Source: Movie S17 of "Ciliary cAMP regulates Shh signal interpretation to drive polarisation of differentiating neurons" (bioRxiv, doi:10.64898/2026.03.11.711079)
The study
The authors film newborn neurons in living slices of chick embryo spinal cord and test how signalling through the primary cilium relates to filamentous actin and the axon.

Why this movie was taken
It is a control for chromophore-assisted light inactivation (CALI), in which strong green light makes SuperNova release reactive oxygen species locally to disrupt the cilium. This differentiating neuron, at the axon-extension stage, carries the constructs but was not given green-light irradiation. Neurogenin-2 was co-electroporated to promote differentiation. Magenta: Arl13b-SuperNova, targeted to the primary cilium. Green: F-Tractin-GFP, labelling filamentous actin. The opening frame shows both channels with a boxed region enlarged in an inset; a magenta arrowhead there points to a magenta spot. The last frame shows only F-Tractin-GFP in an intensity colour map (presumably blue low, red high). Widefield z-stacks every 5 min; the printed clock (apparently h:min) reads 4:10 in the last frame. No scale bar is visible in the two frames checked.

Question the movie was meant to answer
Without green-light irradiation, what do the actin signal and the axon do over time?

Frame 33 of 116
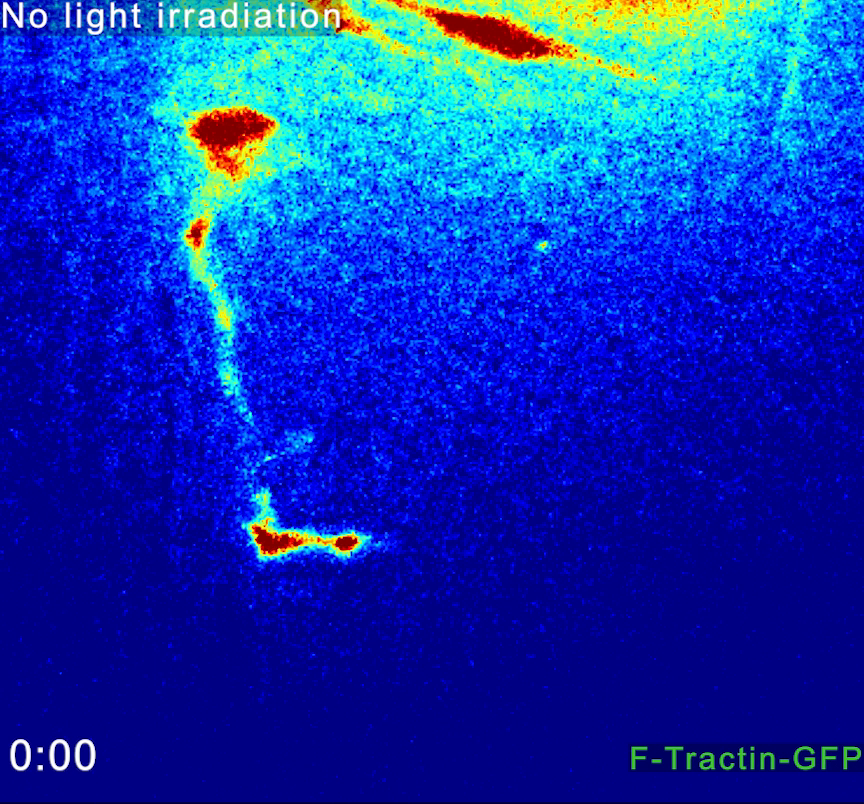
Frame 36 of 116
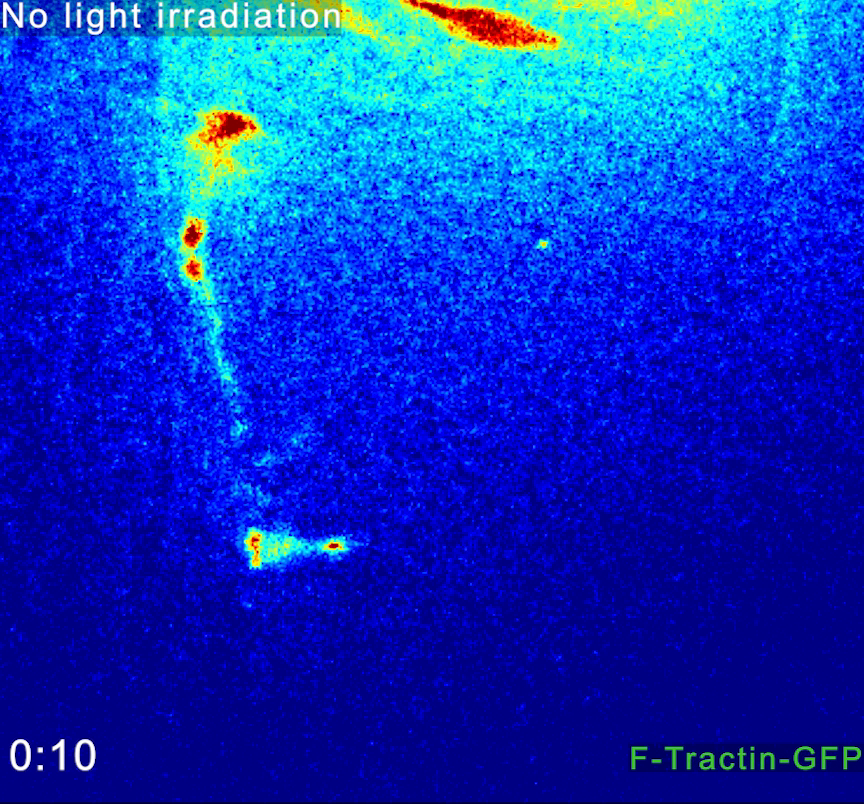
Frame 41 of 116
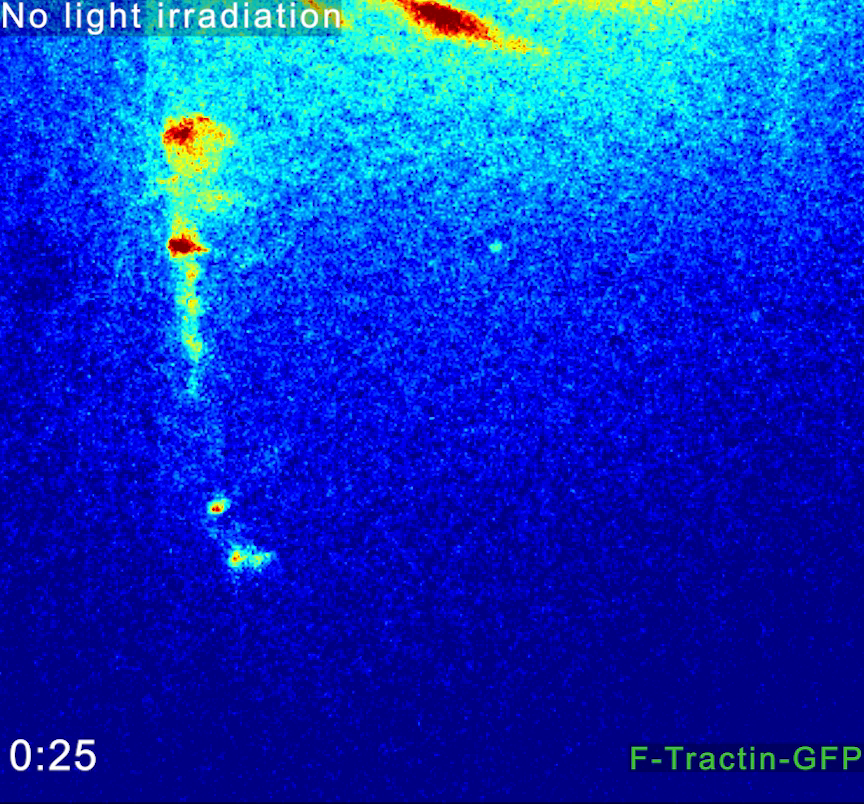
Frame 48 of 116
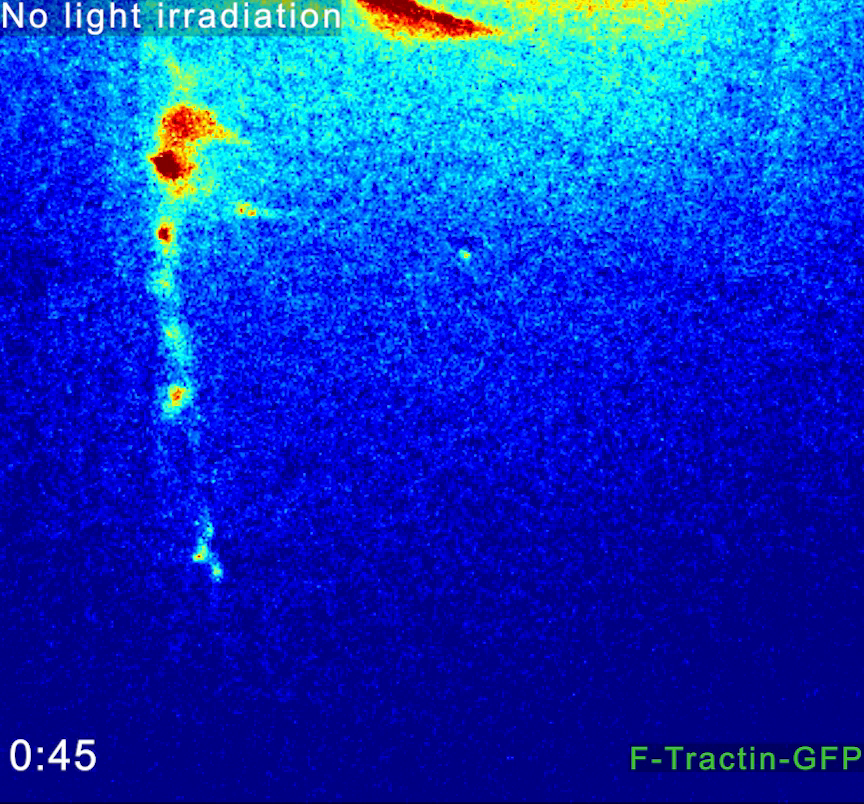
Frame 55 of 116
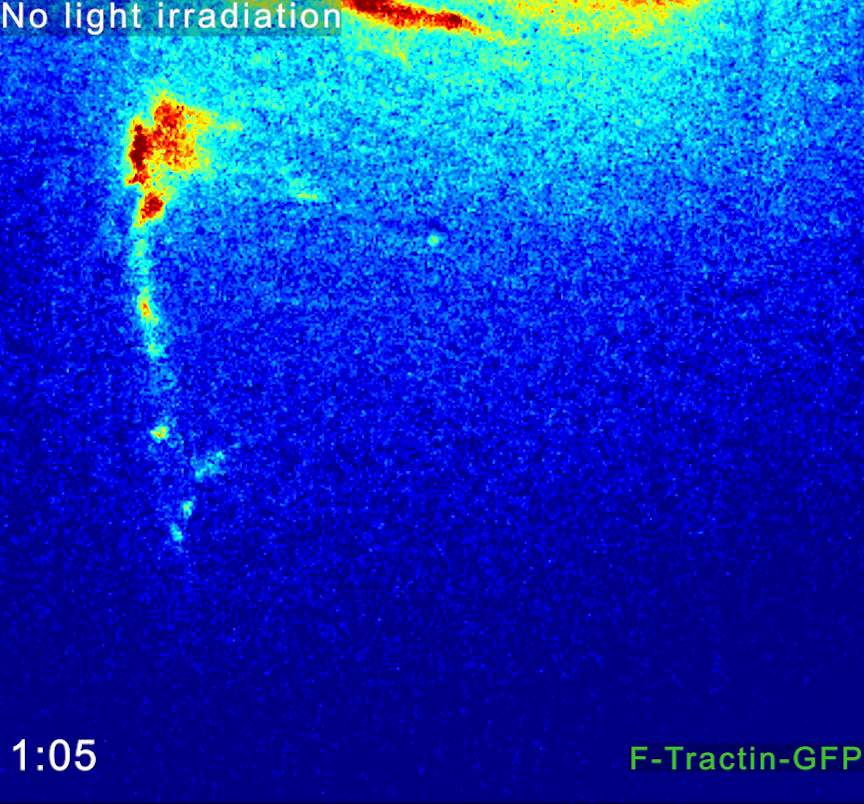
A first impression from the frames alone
Nearly all side projections point to the same side of the axon. Frames: the initial sideways segment, the side projection at 1:05-1:10, the spreading cone at 1:20-2:15, side processes at 2:30-3:00, the shaft spike at 3:20, and the lobes at 3:55-4:10 mostly point one way. The soma's second neurite and fine processes point that way too. The opposite side has only small exceptions (a tail at 1:50, a lobe at 3:40). Inference: the whole neuron may read a lateral cue, or be confined by a boundary on the other side, where background signal is lower. The notes treat each projection as an independent test of direction.

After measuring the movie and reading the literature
One-sided projections on a young spinal axon
A young chick spinal neuron whose axon runs straight down along one side of the labelled tissue sent nearly all its long side projections the same way, and a second such neuron did so even more clearly, but a third whose axon slanted across the tissue showed no overall preference along its shaft; why is untested.

What is missing comes first. No pial or laminin label, no 3D view and no perturbation scored for protrusion side is available, so the cause is untested. The one test of a boundary effect that I could run went against a simple version of it.

The observation is real for this cell. Over 51 distinct timepoints, actin signal standing clear of the axon covers about five times more area on the right, and the right is larger in 45 of 51. A mirrored control shows that the left is equally detectable. It is weaker for small features: in the middle third long shaft projections were 8 left and 8 right, and a looser threshold gave 32 left and 46 right.

In the other movies, S15 repeats it strongly on the shaft (51 right, 3 left after masking the soma), though its growth cone does not (6 left, 3 right). S22 and S24 look similar by eye. S20, with a slanting axon, shows no overall shaft bias (43 left, 42 right), and S18 has projections on both faces. So of three cells measured, two straight axons are biased and one slanting axon is not.

Anatomy remains the likeliest account, at about 55%. The paper draws these neurons against the basal wall, apical to the right, and its rose plot uses the same layout. Side projections in S15 lie parallel to neighbours' radial processes. An axon along that wall would have tissue mainly on its medial face. But in S20 left projections were more common near the soma's left edge (25 left, 9 right) than far from it (2 left, 30 right). The soma edge is only a proxy for the pia, and the distal curve complicates sides, but this does not support a bias that simply fades with distance. S18 also has labelled material left of its axon, and both boxed protrusions in Fig. S5 point right away from the edge. A guidance cue therefore stays open.

The source pictures the pattern without describing it: Figs. 4B, 4C, S4B, S4C and the schematics of Figs. 4B and 6. Its only angular measurement found, S4A, concerns where the axon starts on the cell body in 25 cells, not axonal protrusions. The nearest published result that I opened is in zebrafish, where basal protrusions often bear filopodia directed toward the apical surface (PMC6584357). What remains new is a small side count on chick axons. Its main use is as a caution: projections from one neuron should not be treated as independent tests of direction. Scoring side against a labelled pia, in many straight and oblique axons, would decide.

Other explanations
1. Lateral or medial guidance cue read by the neuron (about 25%, raised after the distance test). For: soma, shaft and S17 cone agree; right-pointing protrusions also occur away from the edge (S5). Against: S20 shaft 43 left/42 right, S15 cone 6 left/3 right. No cue tested.
2. Exploratory turning toward the midline (about 12%). For: S18 and S20 axons turn right; S20's distal right excess fits. Against: S15 shaft projections far behind the cone are one-sided; the S17 axon keeps going down.
3. Chance in a few single-cell movies picked for display (about 5%). For: only 3 cells were measured, and timepoints are not independent. Against: S15 repeats it.
4. Detection artefact (<3%). Against: mirror control recovered equally; bias also in the S15 membrane channel.
Projection toward or away from the viewer is unscored; it cannot create a left-right bias.

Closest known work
Nearest, opened (passages): PMC6584357. Zebrafish spinal neurons extend protrusions along the basal surface that 'often produce filopodia that are directed radially toward the apical surface' (their Fig. S2B). Same: processes on the basal surface with apically directed filopodia. Differs: transient, longitudinal, pre-axonal protrusions in zebrafish; no side count in the passages read. Left as new: a side count on ventrally growing axons in chick slices, in 2 cells with the bias and 1 without.
PMC11760026 (opened, passages): about 70% of C. elegans VD growth-cone filopodia are on the dorsal half, lost in unc-6 mutants. Same: side-biased filopodia; differs: along the growth direction, netrin-dependent.
PMC7252506 (opened, passages): same slice method; no filopodial bias found in passages read.
PMC3087191 (opening only): laminin orients retinal axon emergence. PMC5607380 (opening only): ventricular-zone netrin guides hindbrain commissural axons.

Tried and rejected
- Tracings that followed noise or the printed clock were discarded; a check returned nothing.
- My first S20 shaft counts (45 left/59 right; thirds 6/15, 16/26, 23/18) were contaminated as the soma drifted into the counted zone. Re-counted with the soma masked: 43/42, with no steady time trend. The claim that the bias fades as the axon leaves the edge is withdrawn.
- The re-count has faults: one displayed S20 frame took the growth cone for the soma, and in S15 the mask covers much of the upper shaft (a check pictures).
- S20 total area (75,470 left/249,602 right) is right-biased but was not used, because the path ends at the lowest point and puts the growth cone on the right; the same choice may inflate the distal right area in S17.
- Left-side blindness rejected by the mirror control.
- S21 and S23 not opened (five-movie limit): dependence on Smo or GPR161 untested.

